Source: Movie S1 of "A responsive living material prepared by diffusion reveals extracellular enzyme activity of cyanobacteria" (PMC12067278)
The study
The authors try to load the photosynthetic cyanobacterium Synechococcus elongatus PCC 7942 (non-motile laboratory strain, rods about 2 µm long) into an already crosslinked, temperature-responsive nanoclay-PNIPAm hydrogel, which shrinks when warm and swells when cool, and follow the material over time.

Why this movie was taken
To track single cells for a mean squared displacement analysis. A thin gel sheet (20 x 5 mm; thickness given as 0.025 mm in the text, 0.25 mm in the caption) was deswelled at 40 °C and put on a slide. A 5 µl drop of diluted culture was pipetted onto it, and focus was set just below the gel surface while the gel cooled and reswelled. Single panel; fluorescence is chlorophyll a autofluorescence (TRITC filter). Purple circles mark cells located by the TrackMate software; coloured lines are tracked paths, already drawn in full in the first frame. The gel edge and drop are not labelled. One image every 5 s for 5 min, played at 25x. Scale bar 100 µm.

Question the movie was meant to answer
Do the cells change position while the gel reswells, and if so how far and in what manner?

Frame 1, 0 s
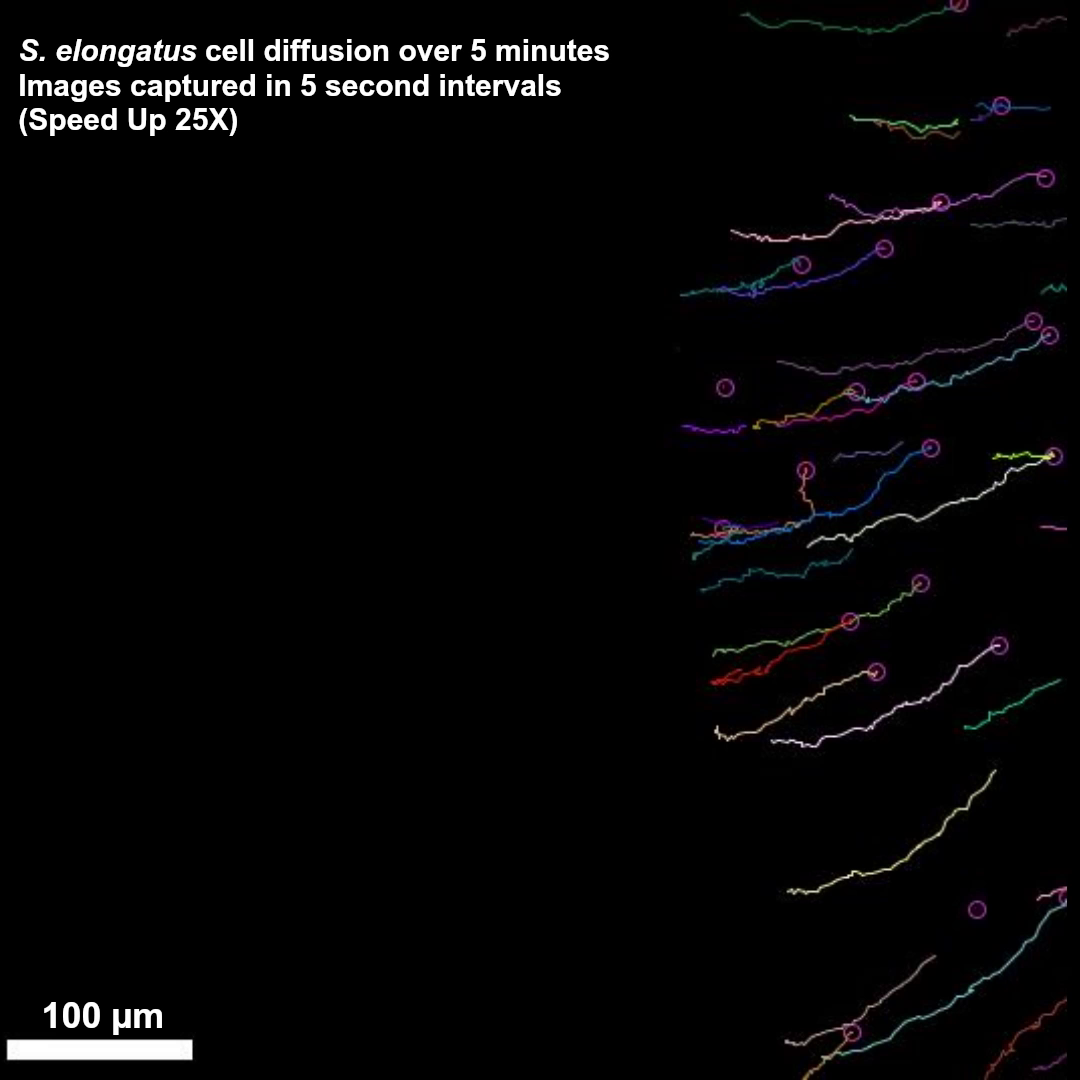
The system pairs living cells with a responsive polymer. *S. elongatus* PCC 7942 is a rod about 2 µm long, and this laboratory strain cannot propel itself, so displacement must come from Brownian motion, fluid flow or movement of the gel. PNIPAm chains expel water and collapse above roughly 32 °C, then rehydrate on cooling; nanoclay crosslinks hold the network together. The warm, shrunken gel should therefore take up water from the culture drop as it cools, possibly drawing cells along. The experiment asks whether cells move during this reswelling, and whether they wander or drift.

At the start, chlorophyll-bearing cells are sparse and confined to one side of the field, leaving a broad region without detected cells. That region could be gel not yet reached or simply lie outside the drop, as neither edge is labelled. Most circled cells sit at the end of their path farther from this empty region, so the pre-drawn tracks forecast movement toward it. Many run roughly parallel for 50–150 µm, with small jitter. Free diffusion of a cell this size in water would give only about 20 µm in five minutes, so directed transport probably dominates. The tracks alone cannot show whether cells enter the gel, ride flow over it, or move with the swelling network.

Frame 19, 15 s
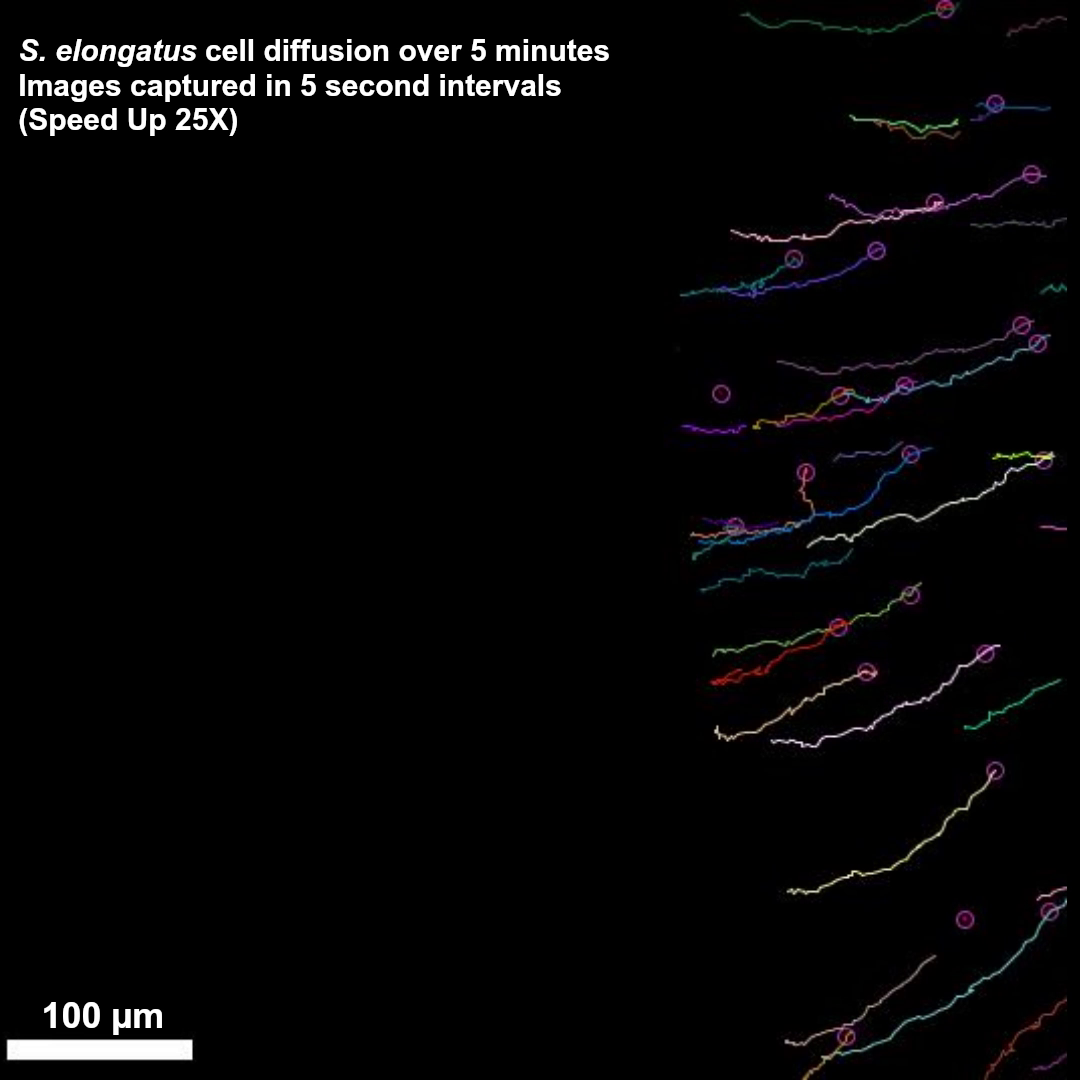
Most cells are being carried together toward the cell-free region. Over 15 s many advance about 4–12 µm (roughly 0.3–0.8 µm/s), mainly along similar headings. Brownian motion could move a free cell this size about 4 µm in that time, but in random directions, so the shared heading points to drift with diffusion superimposed. Cells deeper in the populated zone tend to move farther than those nearest its border, where one advances only about 3 µm and another goes about 6 µm the opposite way. Another cell, a little behind the border, barely moves. These exceptions argue against a sheet moving rigidly as one, and could reflect diffusion, local return flow or temporary sticking.

One cell becomes detectable in the middle of the populated area, so it probably came into focus from another depth. Water uptake by the cooling gel could pull this flow, but drop spreading or evaporation at the drop's edge could do the same, and the frames do not show cells penetrating the polymer.

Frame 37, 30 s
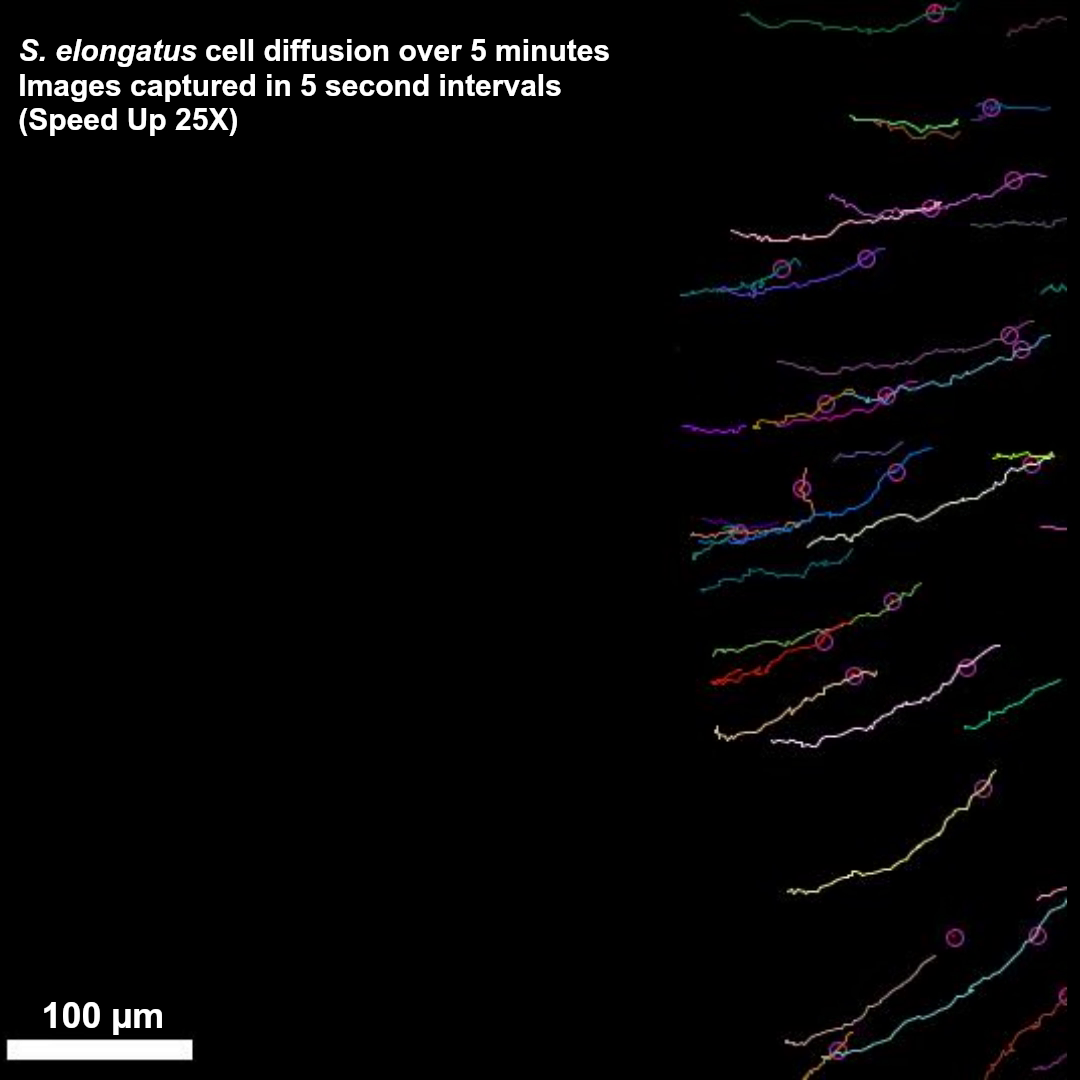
The cells keep drifting at much the same pace, so the driving force has persisted for half a minute. Most advance about 6–14 µm, or 0.4–0.9 µm/s, along their own paths. The flow is not uniform: cells at one end of the populated zone head almost straight for the empty region, while those at the other end move faster and more along the border. Nearly all share an along-border component, but the cell nearest the border makes no net advance toward the empty region, as if transport that way weakens there. That would fit curved liquid flow near a gel or drop edge, though a deforming gel could also carry cells unevenly.

The cell behind the border that had barely moved now travels about 9 µm, mostly parallel to the border, so lasting adhesion is unlikely. Another cell enters from the populated side, consistent with continued supply. A border cell is no longer detected, possibly because it left focus; entry into the polymer is not shown.

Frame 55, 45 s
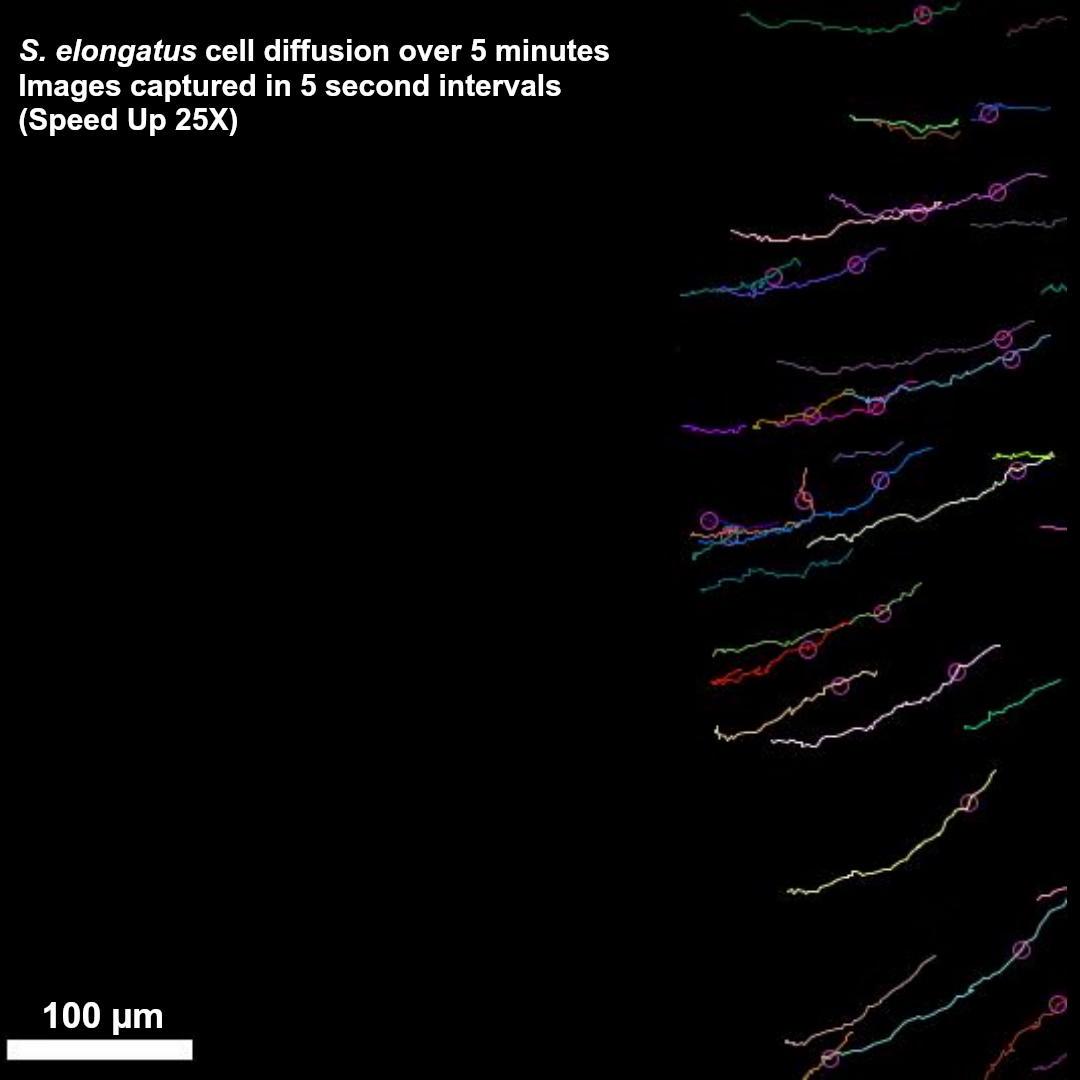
The cells are still being carried collectively, so the force behind the drift has not faded by 45 s. Most advance about 4–12 µm in 15 s (0.25–0.8 µm/s) on headings shared with their neighbours. Random steps add up only as the square root of time, whereas steady transport adds up linearly, so drift increasingly outweighs diffusion. Mean squared displacement should therefore rise faster than for diffusion alone.

The cell nearest the border that had stalled now moves about 5 µm toward the empty region, so my earlier idea that transport stops there was too strong; it is slower, perhaps uneven. The cell behind it still slides about 6 µm along the border. Another cell becomes detectable at the border and shifts roughly 3 µm backward, small enough for Brownian motion but also compatible with local return flow. Its appearance could reflect movement between depths, though brief detection gaps elsewhere make single appearances or losses weak evidence of cells entering the gel.

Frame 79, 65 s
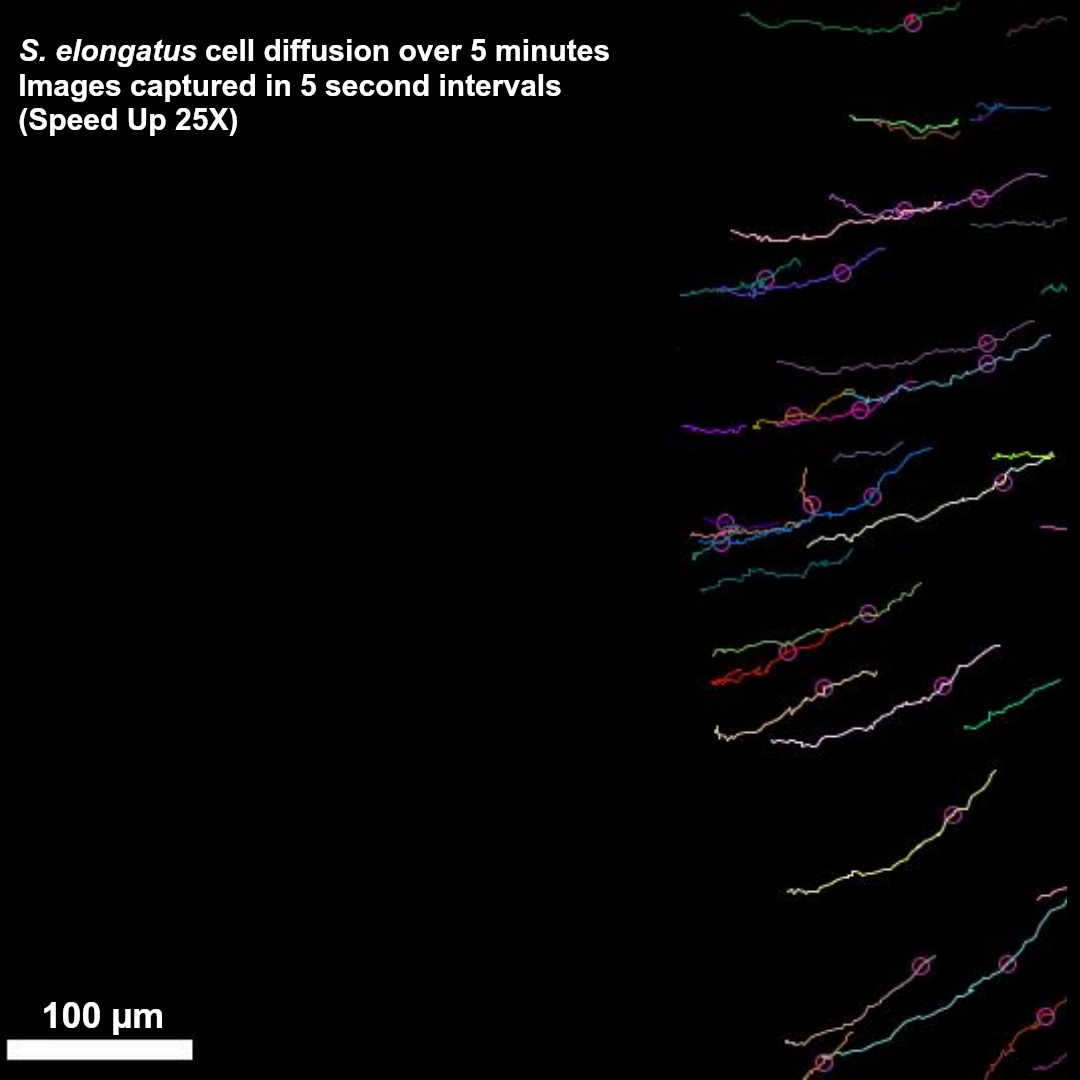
Drift still carries most cells toward the empty region, commonly 7–11 µm in 20 s (about 0.35–0.55 µm/s). This is slightly below the fastest earlier speeds, but too small a change to show that the driving force is fading.

The telling event is at the border, where two neighbouring cells pass in opposite directions only about 10 µm apart: one continues about 5–6 µm forward, the other about 9 µm back into the populated zone. That cell has now retreated for 30 s, about 12 µm in all, so Brownian motion, which I offered for its first step, looks less likely alone. Such opposed motion is hard to explain if one uniformly swelling patch of gel carries both. Recirculating liquid near an edge, with the cells at slightly different depths, probably fits better, though depth is not resolved. Another cell behind the border also moves about 5 µm back.

Elsewhere, a drifting cell that had dropped out of detection for about 10 s reappears farther along the same line and keeps pace with its neighbours. A dropout followed by steady drift fits brief passage out of focus within moving liquid.

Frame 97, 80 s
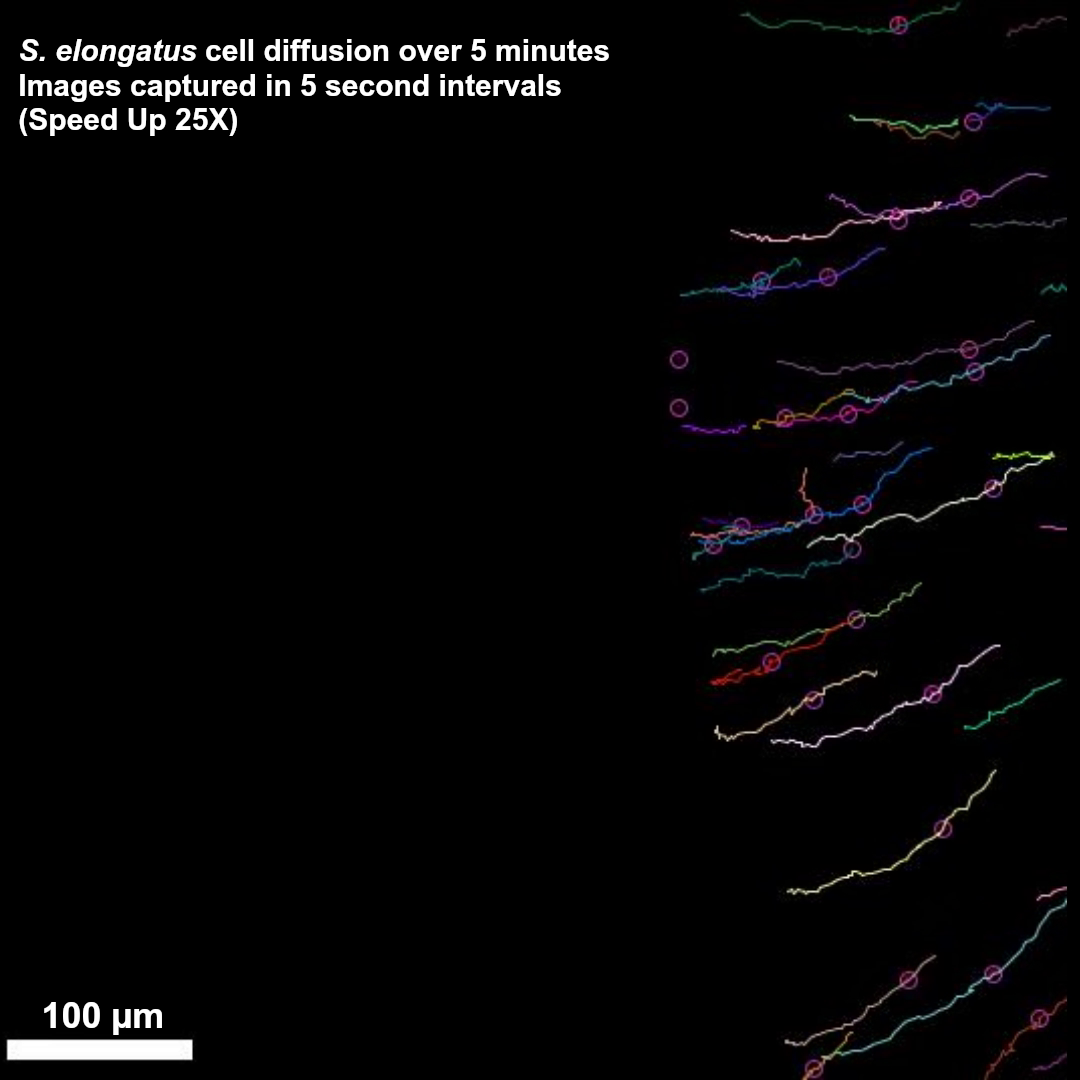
A counterflow now looks probable near the border. The retreating cell moves another 9 µm or so back into the populated zone, while its forward-moving neighbour advances about 5 µm. Its retreat totals roughly 21 µm in 45 s, well beyond the 7 µm or so expected from diffusion. As this strain does not swim, liquid flowing back at a slightly different depth is the likeliest carrier, with local gel deformation less likely. The main drift continues at about 5–10 µm in 15 s, with no clear slowing, so its driving force persists.

Two objects become detectable together at the outermost edge, ahead of every drifting cell. Nothing was tracked toward either place beforehand, so refocusing or brightening past the detection threshold could explain them as well as arrival could. Both barely move over 5 s, too briefly to indicate trapping in the gel. One newly detected cell farther back joins the forward drift and another reappears after a brief dropout, consistent with cells passing in and out of focus within moving liquid. None of this shows polymer penetration.

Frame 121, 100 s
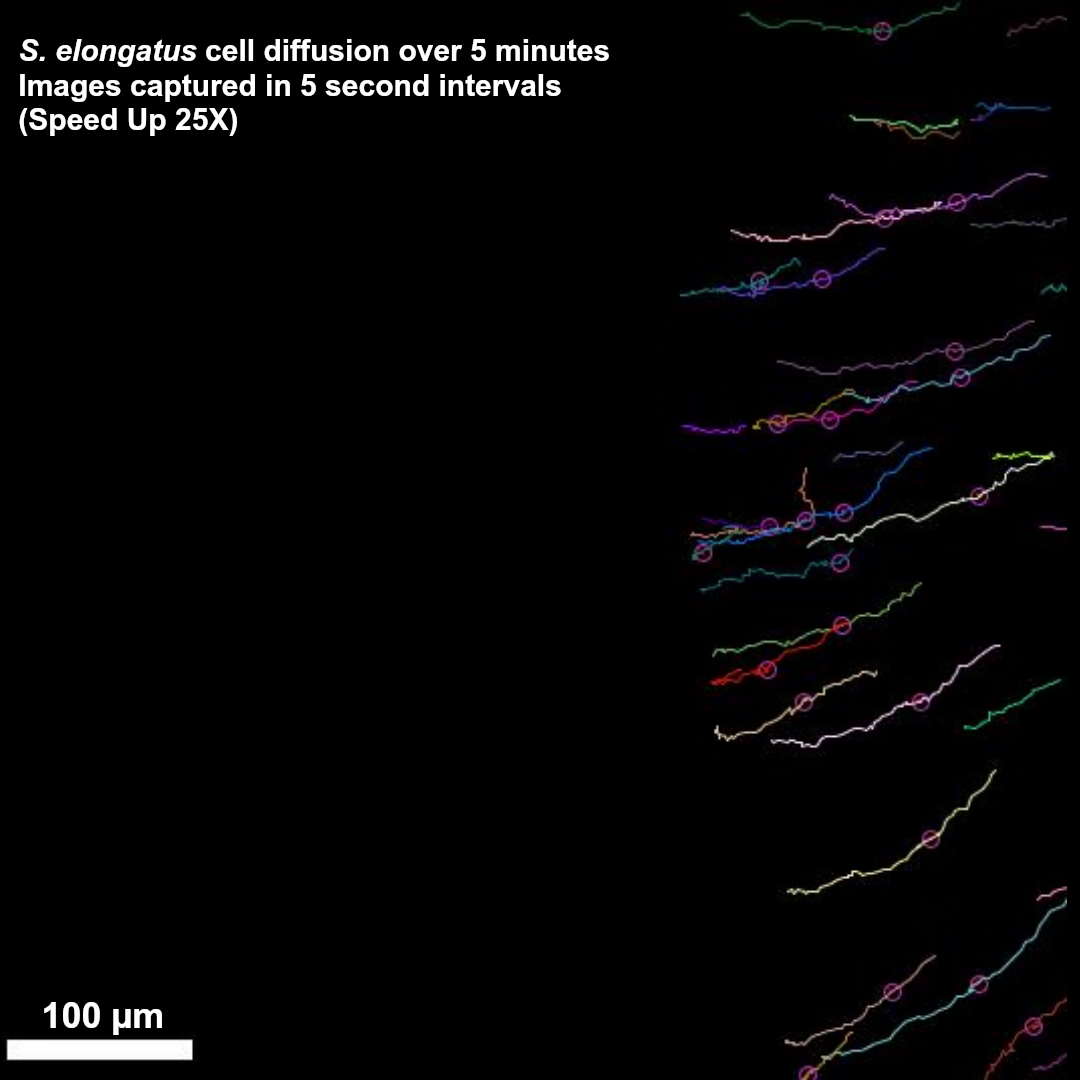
The retreating cell strengthens the case for a return current near the border, while the main drift holds its pace. That cell moves about 16 µm farther back into the populated zone, making its retreat about 36 µm in 65 s; diffusion would give roughly 9 µm. Its neighbour still advances about 7 µm the opposite way, so liquid recirculating at different depths remains likelier than swelling gel carrying both.

Most other cells advance about 5–11 µm in 20 s (0.25–0.5 µm/s). Away from the border their mean velocity toward the empty region is still about 0.4 µm/s, as in the first minute, so neither water uptake nor drop flow, whichever drives it, has visibly waned. Cells near the border tend to be slower, and one barely moves, which points to a difference of place more than of time.

The two outermost detections at 80 s are lost again by 85 s and have no drawn path, so they are poor evidence of arrival or trapping. Polymer entry remains unshown.

